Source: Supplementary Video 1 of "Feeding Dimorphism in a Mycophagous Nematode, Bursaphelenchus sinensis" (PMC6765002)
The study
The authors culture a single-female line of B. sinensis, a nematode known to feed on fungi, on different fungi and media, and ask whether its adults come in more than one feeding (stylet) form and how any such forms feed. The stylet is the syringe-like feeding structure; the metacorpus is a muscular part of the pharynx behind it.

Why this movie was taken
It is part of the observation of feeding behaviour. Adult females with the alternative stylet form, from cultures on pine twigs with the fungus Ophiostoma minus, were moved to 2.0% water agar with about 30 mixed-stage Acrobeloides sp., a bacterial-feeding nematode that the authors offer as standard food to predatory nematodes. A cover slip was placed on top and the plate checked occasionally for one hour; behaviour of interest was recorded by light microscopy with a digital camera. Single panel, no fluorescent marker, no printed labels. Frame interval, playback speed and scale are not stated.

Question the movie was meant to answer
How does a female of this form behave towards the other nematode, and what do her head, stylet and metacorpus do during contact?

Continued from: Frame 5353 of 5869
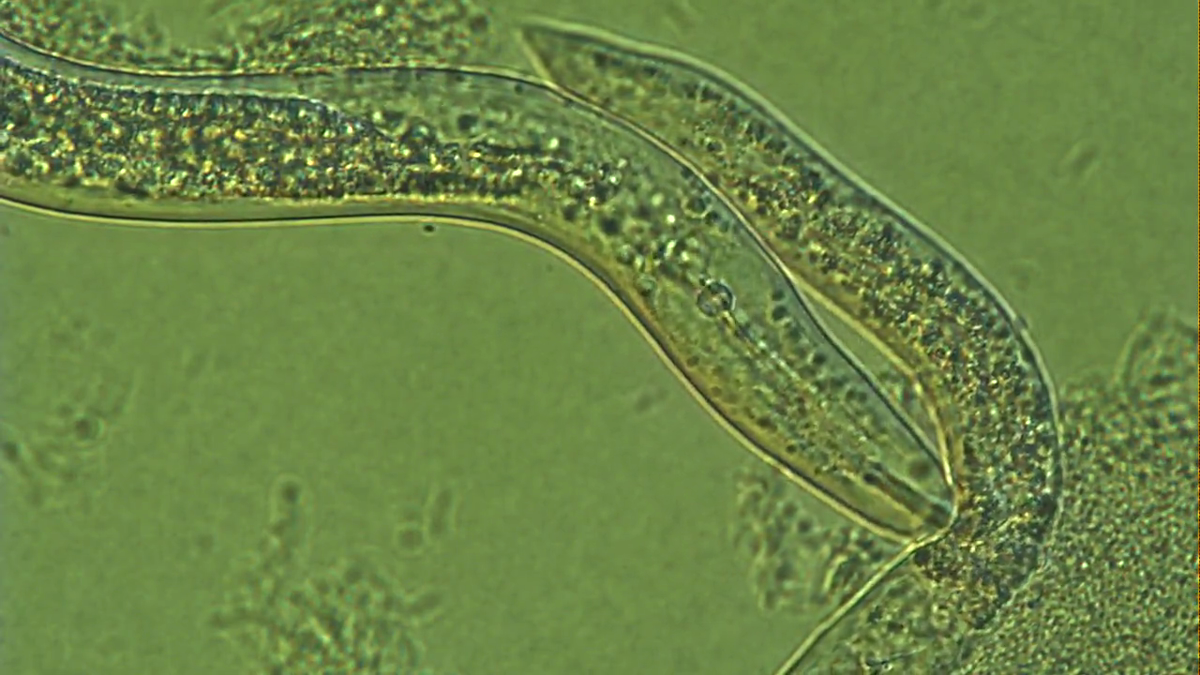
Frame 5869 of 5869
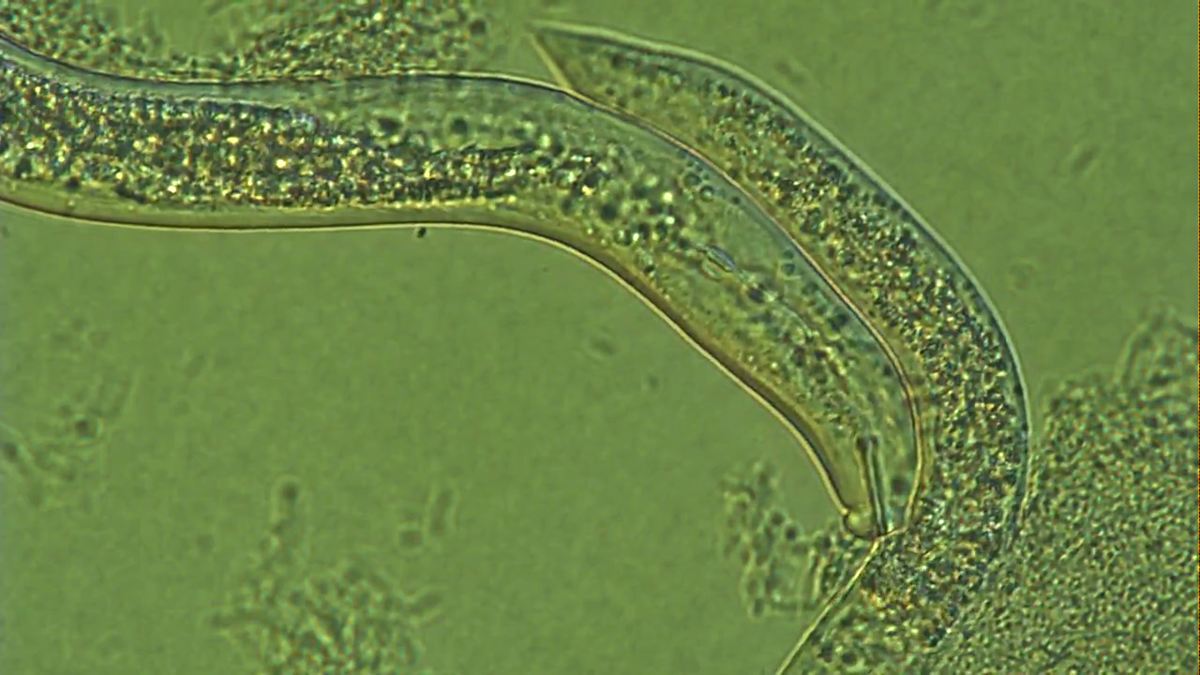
The female is still attached as the recording ends, levering through a full swing to both sides of the grip. She kinks until the stylet points straight across the other worm, swings back past her neck line, partly straightens, then bends the opposite way until head and prey lie side by side. That last bend carries the gripped wall and neighbouring flank toward her side while distant debris stays put, supporting firm attachment. A rounded lip bulges on one side of the stylet in the first kink and on the other in the last, so the hold probably centres on the mouth or stylet tip.

The stylet keeps its length. In the straight-across kink its paired edges may run a very short way past the wall, but at the end it stops visibly at the wall, so neither thrust nor penetration is shown. The metacorpal valve opens round at least twice in the first third of the interval, then stays a slim oval in the views sampled to the end, although the head goes on swinging. Pumping therefore comes in bouts and can lapse during vigorous levering as well as during rest. The prey stays full without obvious struggle: a sustained attack with metacorpal pumping is shown, removal of prey contents is not.

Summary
Elapsed time is unknown, so times are frame numbers, and only every tenth frame was sampled closely. The *B. sinensis* female combines a mouth grip, a stiff stylet, body-wall muscles that swing her head, and a pumping metacorpus. Contact is already made at frame 1. She slides forward by more than half a stylet length within about 60 frames, then rocks her head about the grip until about frame 1780. She holds nearly still until about 2320, starts to swing again by 2341, and rocks to 5869, where she bends to lie beside the other worm with her mouth still attached. The gripped flank repeatedly moves with her lips, which supports attachment. The metacorpal valve opens from a slim oval to a round body about fifty times, usually for less than twenty frames, while neighbouring tissue changes far less. No opening was found from about 1761 to 2321. Pumping thus stopped and resumed with the rocking, but it was also sparse during vigorous levering (about 3850–4430 and after 5550). Her stylet base stays about as far behind the lips throughout. The other worm remains full, without obvious struggle, leakage or collapse.

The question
The movie answers most of it. The female holds another nematode by the flank and levers her head about that grip, with a quiet hold between two long bouts. Her metacorpus pumps repeatedly while her mouth is attached, so this looks like a sustained predatory attack with feeding attempts. In related nematodes metacorpal dilation draws in fluid, but no material is seen moving along the duct. Her stylet points at the gripped wall and no repeated thrusting is resolved. Fine edges in line with the stylet sometimes run on past the wall (near 481, 3741, 3951, 4101), which suggests a lodged tip, but they could not be told apart reliably from the prey's granules. Penetration, removal of prey contents and killing are not proven; approach and release are not shown. The true pumping rate is also unknown, because strokes between sampled frames are missed.

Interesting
First, pumping comes in irregular bouts. It accompanies rocking in the first long bout, ceases during the still hold and returns with movement. Drinking may alternate with secretion or rest. Confidence in the valve openings is high, in their meaning moderate. Full-rate recording, with dye in the prey, would show the rhythm and whether fluid moves.

Second, the prey stays passive throughout a forceful attack. Stylet secretions might have subdued it, but it could have been sick, dead or pinned by the cover slip beforehand. Confidence in the passivity is high, in its cause low. Recording from before contact, touching prey after release and including unattacked controls would test this.

Third, the prey's tapered end, outside the view at frame 1, comes into view by about 4441 and is visible at 5869, and its flank swings in step with her head. She is probably levering or dragging it, although it may be moving weakly itself. Her trunk is not a fixed anchor, since it slides by a quarter to a half of a stylet length at times. Confidence in the displacement is high, in the driver moderate. Wider-field tracking with immobilised prey would separate these.

